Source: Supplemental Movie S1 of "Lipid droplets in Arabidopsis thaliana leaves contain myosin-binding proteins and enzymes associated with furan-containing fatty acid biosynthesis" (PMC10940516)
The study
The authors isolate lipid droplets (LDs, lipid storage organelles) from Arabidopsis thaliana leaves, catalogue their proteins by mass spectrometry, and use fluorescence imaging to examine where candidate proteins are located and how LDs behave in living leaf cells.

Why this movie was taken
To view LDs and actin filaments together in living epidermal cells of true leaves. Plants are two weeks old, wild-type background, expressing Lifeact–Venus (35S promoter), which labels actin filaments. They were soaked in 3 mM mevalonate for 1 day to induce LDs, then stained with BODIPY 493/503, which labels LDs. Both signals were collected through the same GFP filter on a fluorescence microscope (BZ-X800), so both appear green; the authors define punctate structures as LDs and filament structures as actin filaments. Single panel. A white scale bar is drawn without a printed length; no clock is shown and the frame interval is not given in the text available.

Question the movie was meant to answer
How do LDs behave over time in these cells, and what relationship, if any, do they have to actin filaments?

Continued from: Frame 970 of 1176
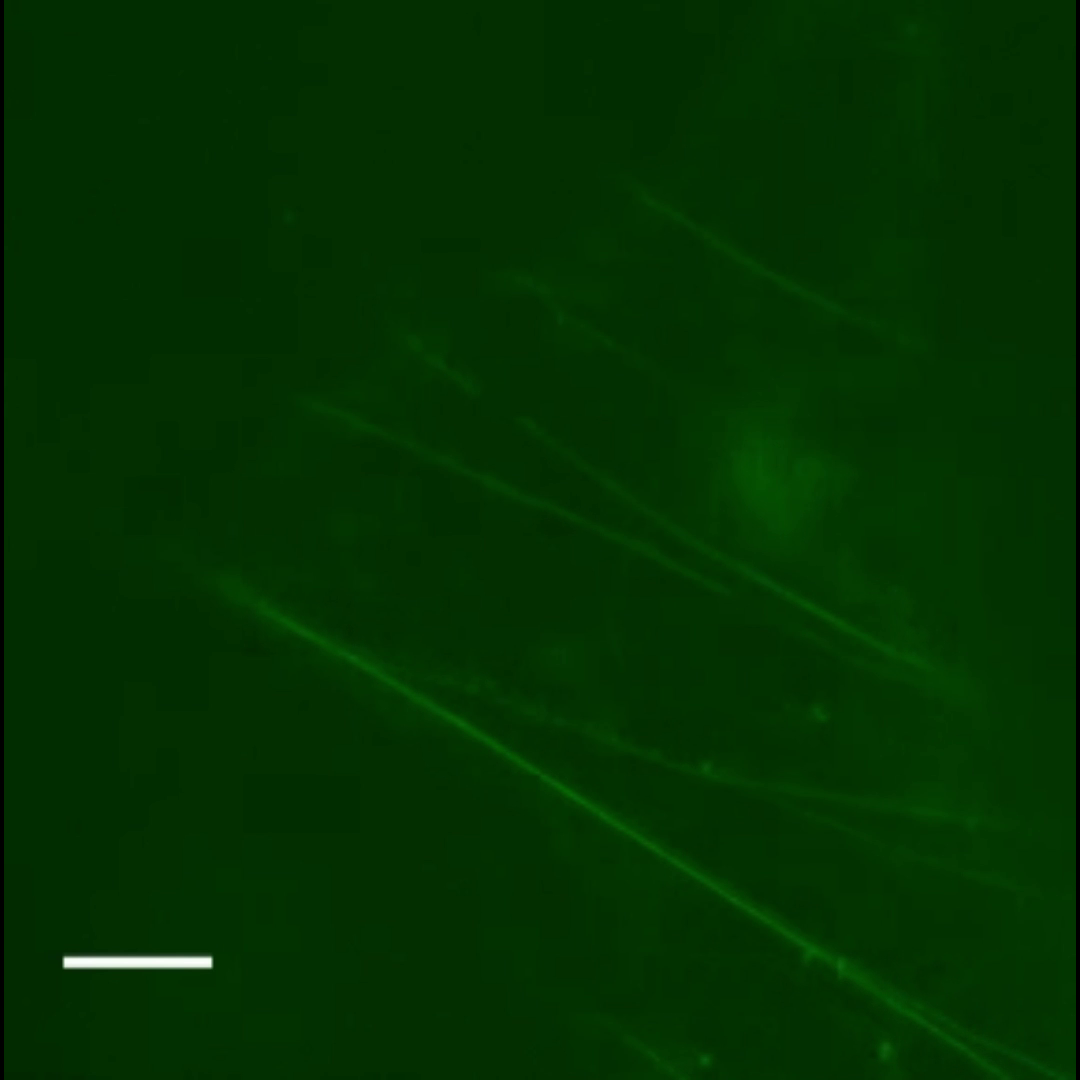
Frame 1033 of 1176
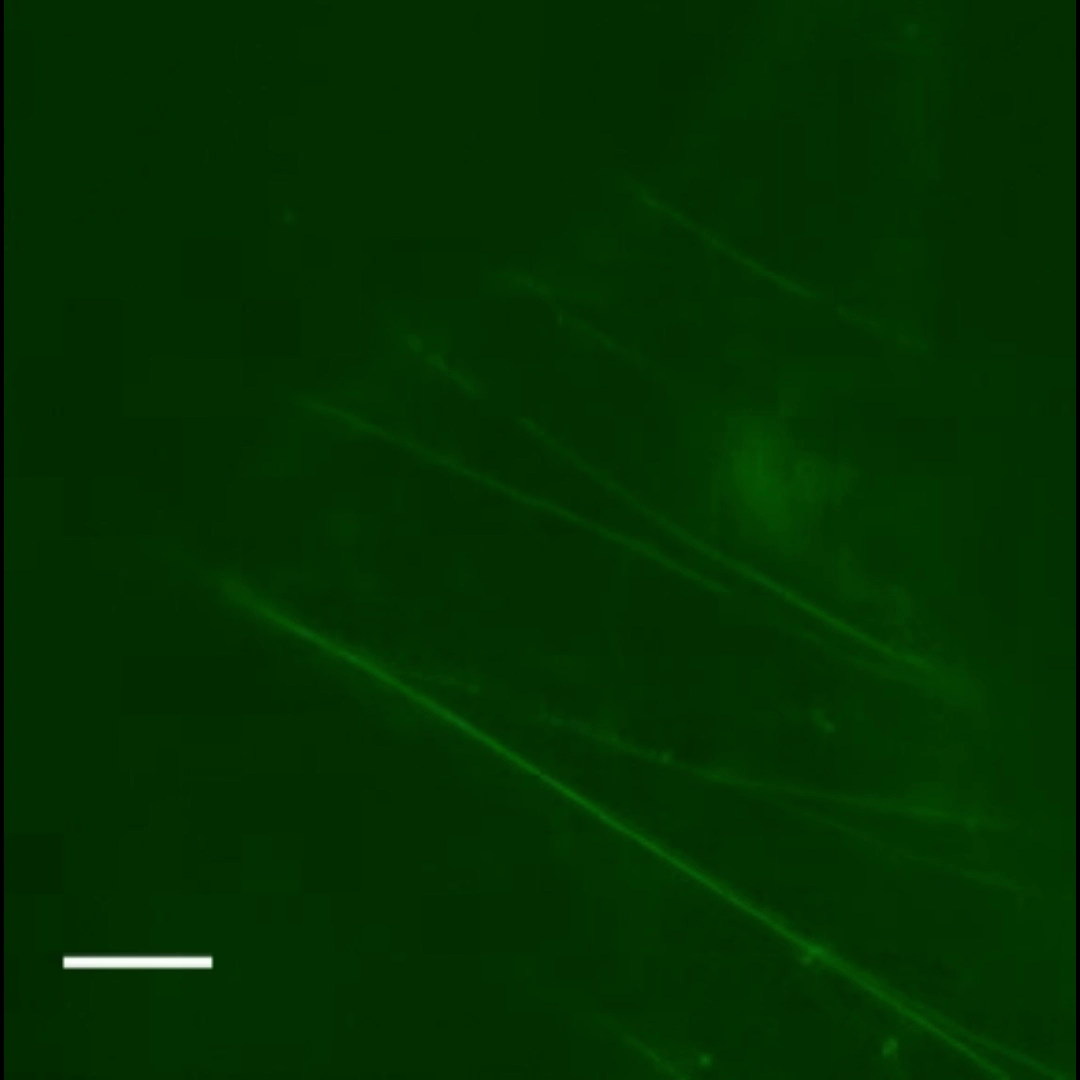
The queue on the bright actin bundle closes up: the follower, now overlapping the droplet that caught it, travels about a fifth of a scale-bar length in the first third of the interval, reaches the stalled leader, and stops there too. The leader is not pushed forward, even though the arriving droplets were moving fast, so it is probably held by more than lost motor engagement, perhaps by an ER tether. Three droplets therefore probably share this site. Only two lobes can be told apart, which favours docking or overlap, but fusion between two of them cannot be excluded; earlier contacts here came apart only later.

On the fainter branch, the droplet that had scarcely moved sets off again in the usual direction, covering nearly 0.3 scale-bar lengths with a brief pause. Its stop was reversible, and one track regains movement while the other jams, so a cell-wide halt is unlikely. The off-cable pair only reorients and shifts slightly.

The cable beyond the presumed nucleus now also shows a break. Earlier breaks have neither widened nor regrown, so fading plus compression now looks likelier than severing.

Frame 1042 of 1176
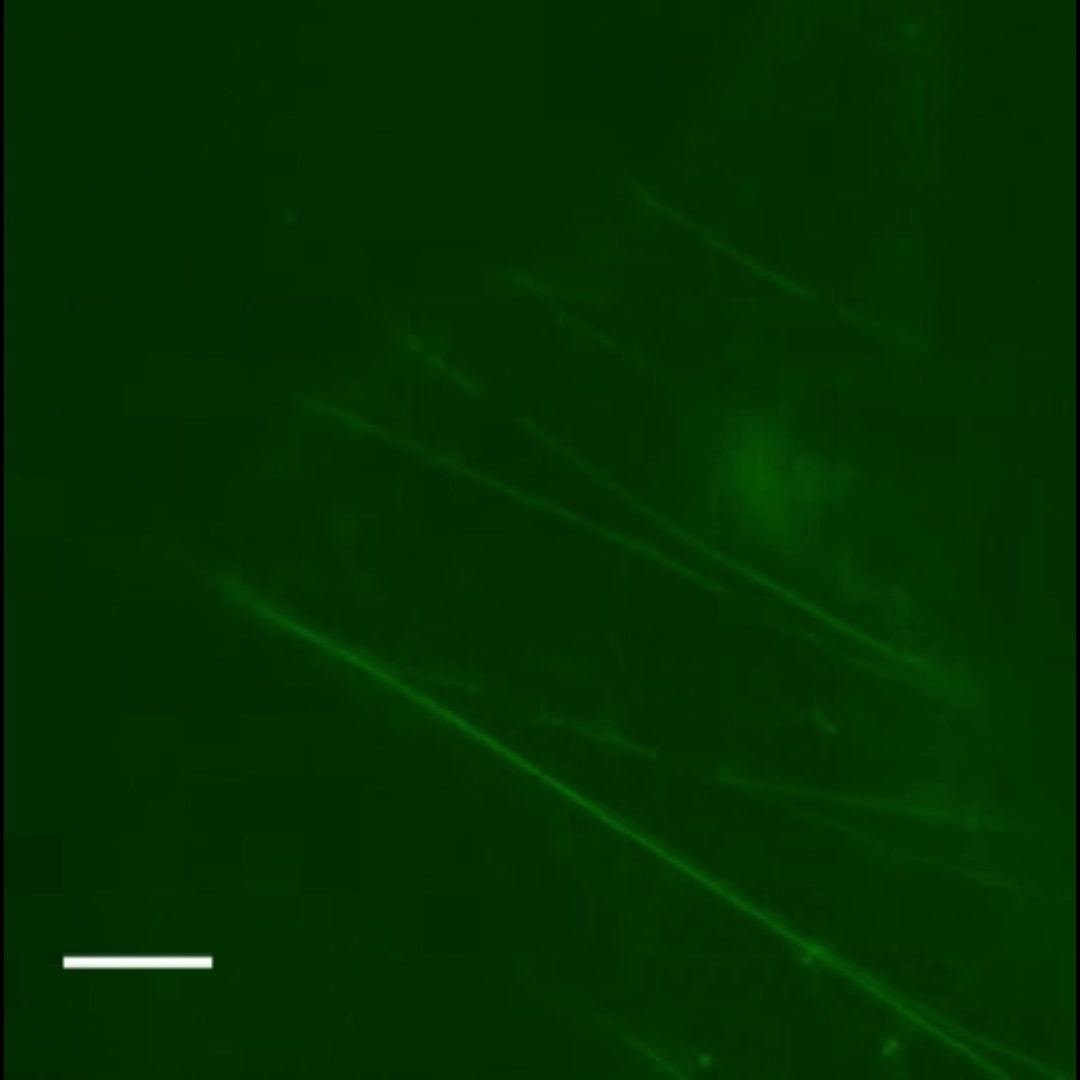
The fainter actin branch and its droplet seem to vanish together, but this is probably lost signal rather than a cellular event. The droplet that had just resumed travel is still there early on, barely advancing. It is then gone, along with the short stretch of Lifeact-labelled filament around it, about half a scale-bar length.

Severing followed by release of the droplet could remove both, but no displaced punctum appears nearby, the cut ends stay aligned without recoiling, and the rest of the branch does not shift. A dim stretch erased by video compression explains all of this more simply. The off-cable pair also blurs into one elongated mark without moving, so that is not evidence of fusion.

The two-lobed punctum on the bright bundle stays in place, as do the cables. The droplet's disappearance therefore says nothing about whether its transport continued, and the newest gap adds to the doubt about the earlier breaks.

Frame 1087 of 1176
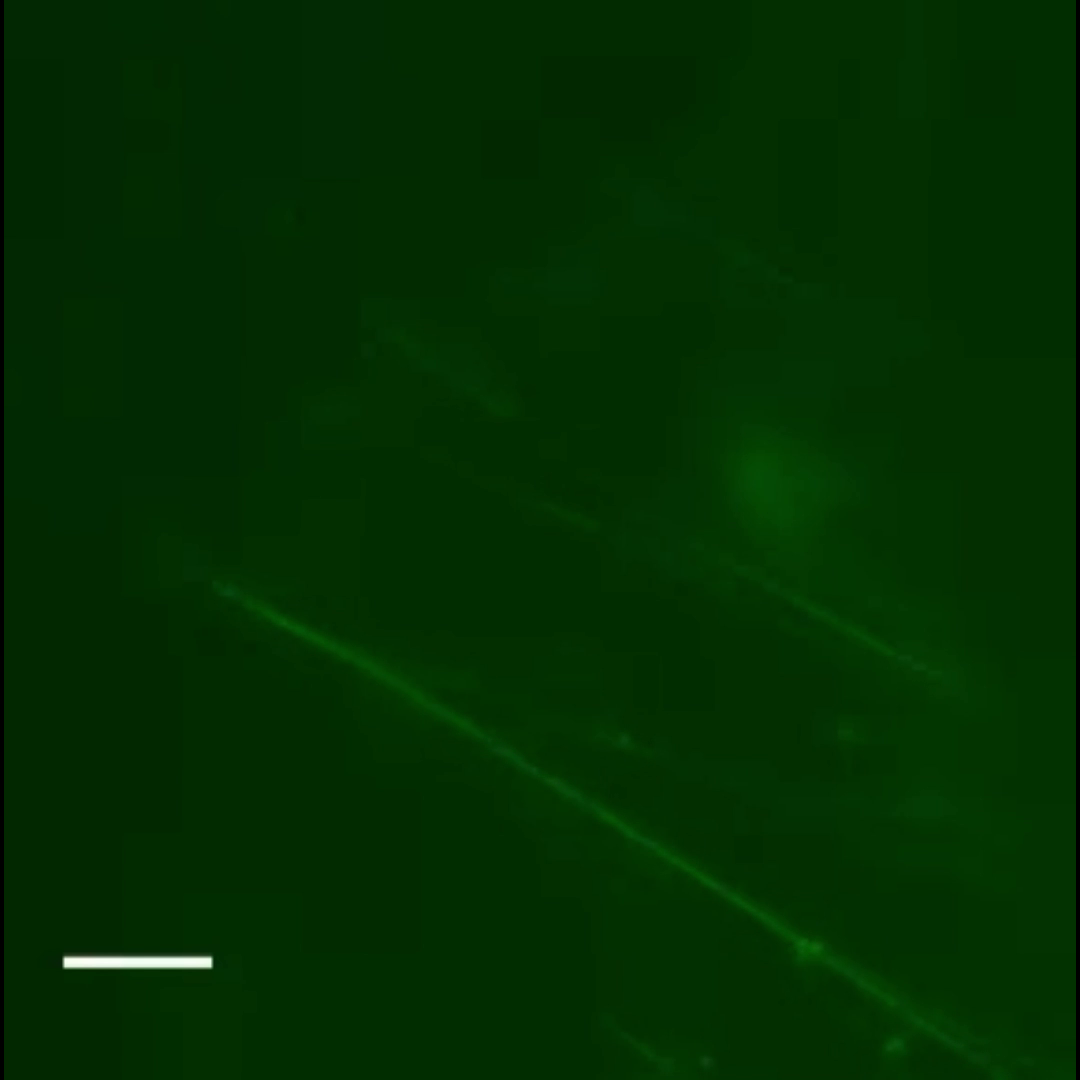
The cell most likely keeps its actin cables, although nearly all the fine ones fade together within the first few frames. True depolymerization would probably spare some cables for longer or leave displaced fragments; here cables far apart dim at once while the thick bundle barely shifts. One faded stretch later re-emerges along its old course, and faint Lifeact signal now reaches into a former break near the presumed nucleus. This further weakens the severing explanation: bleaching revealed by an abrupt video-compression refresh fits better.

On the fainter branch, transport probably goes on. A punctum appears just ahead of where the vanished droplet was, on the same course, and advances about 0.15 scale-bar lengths in the usual direction, slowing as it goes. It is probably the same droplet, hidden for a few frames rather than lost. On the bright bundle, the docked droplets stay at the same site, at most creeping slightly, so their stall is long-lasting.

The off-cable pair now shows as one faint spot, shifted slightly in its earlier drift direction. The jump coincides with the refresh, so it may be delayed drift or loss of one member from view. Apparent stillness in recent frames therefore deserves less weight as evidence of stable tracks.

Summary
In this leaf epidermal cell, actin cables form long-lived tracks along which lipid droplets travel, stop and restart individually. In Arabidopsis leaf epidermis, lipid-body traffic elsewhere needs F-actin and myosin XI (PMC7073070), but motors and ER are unlabelled here.

By frame 85, droplets on the bright bundle and its fainter branch ran one way, two droplets from near the cell edge had turned onto the branch, and one on the farthest cable had moved oppositely. From 85 to 220, neighbours on one track changed pace independently; a droplet parked through 220 was moving again by 271. Overall pace fell: three droplets in turn crossed the same stretch of branch in about 105, 190 and 170 frames. Stress from illumination or differences between droplets could cause this. The sequence restarts after frame 274, so 275–547 repeats early events and later frames are new.

From 548 to 655, a second droplet slowed where the leader had parked, but by 820 it had moved on and a third passed without slowing. By 820, a droplet also left the bundle's split after contact with another. Between 820 and 1033, three droplets queued on the bundle and stayed together through 1087. Fine cables faded late, more likely through bleaching and compression than disassembly.

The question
The movie answers partly. Droplets move along actin filaments, usually in one direction per cable, with variable speeds, reversible pauses and contacts that often come apart. Frames 1–271 show this best; 548–1033 add new examples, whereas 275–547 repeats. Stationary droplets off the visible cables, opposite movement on another cable, and a parked droplet approached by its neighbour argue against sample drift or uniform flow.

The movie does not show that actin is required, that droplets bind it directly, or which motor acts. One cell, one shared filter and no inhibitor limit the inference, and an unknown frame interval and scale prevent absolute speeds. After about frame 970, fading makes droplet and filament losses unreliable.

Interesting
First, two droplets hesitated at nearly the same site on the fainter branch (frames 105–271 and 548–655), yet a third crossed it at a steady pace (before frame 775). A brief ER contact or droplet-specific motor loss fits better than a fixed barrier. Confidence is high for the crossing, low for the cause. Separate-colour imaging of droplets, actin and ER could map many pauses against junctions and contacts.

Second, droplets on the farthest cable and the bright bundle moved in opposite directions (frames 1–148), and two near the cell edge turned round onto the branch (frames 1–85). Cables may differ in polarity, or local flows may differ. Confidence is high for the directions, low for polarity, since one droplet shows the opposite run. Tracking many droplets per cable, with myosin XI mutants and actin inhibitors, would test motor-driven transport; polarity needs a direct filament assay.

Third, contact may change a droplet's movement. A creeping droplet on the bundle moved about four times faster once a quicker one caught it (frames 960–990), whereas an earlier newcomer slowed to its neighbour's pace before one of them left (frames 665–740). The faster droplet might tow the slower one, or contact might coincide with motor recruitment. Confidence is high for the change in pace, low for the mechanism. Marking two droplet populations separately, with labelled myosin XI, could show which droplet carries the motor and whether contacts lead to fusion.

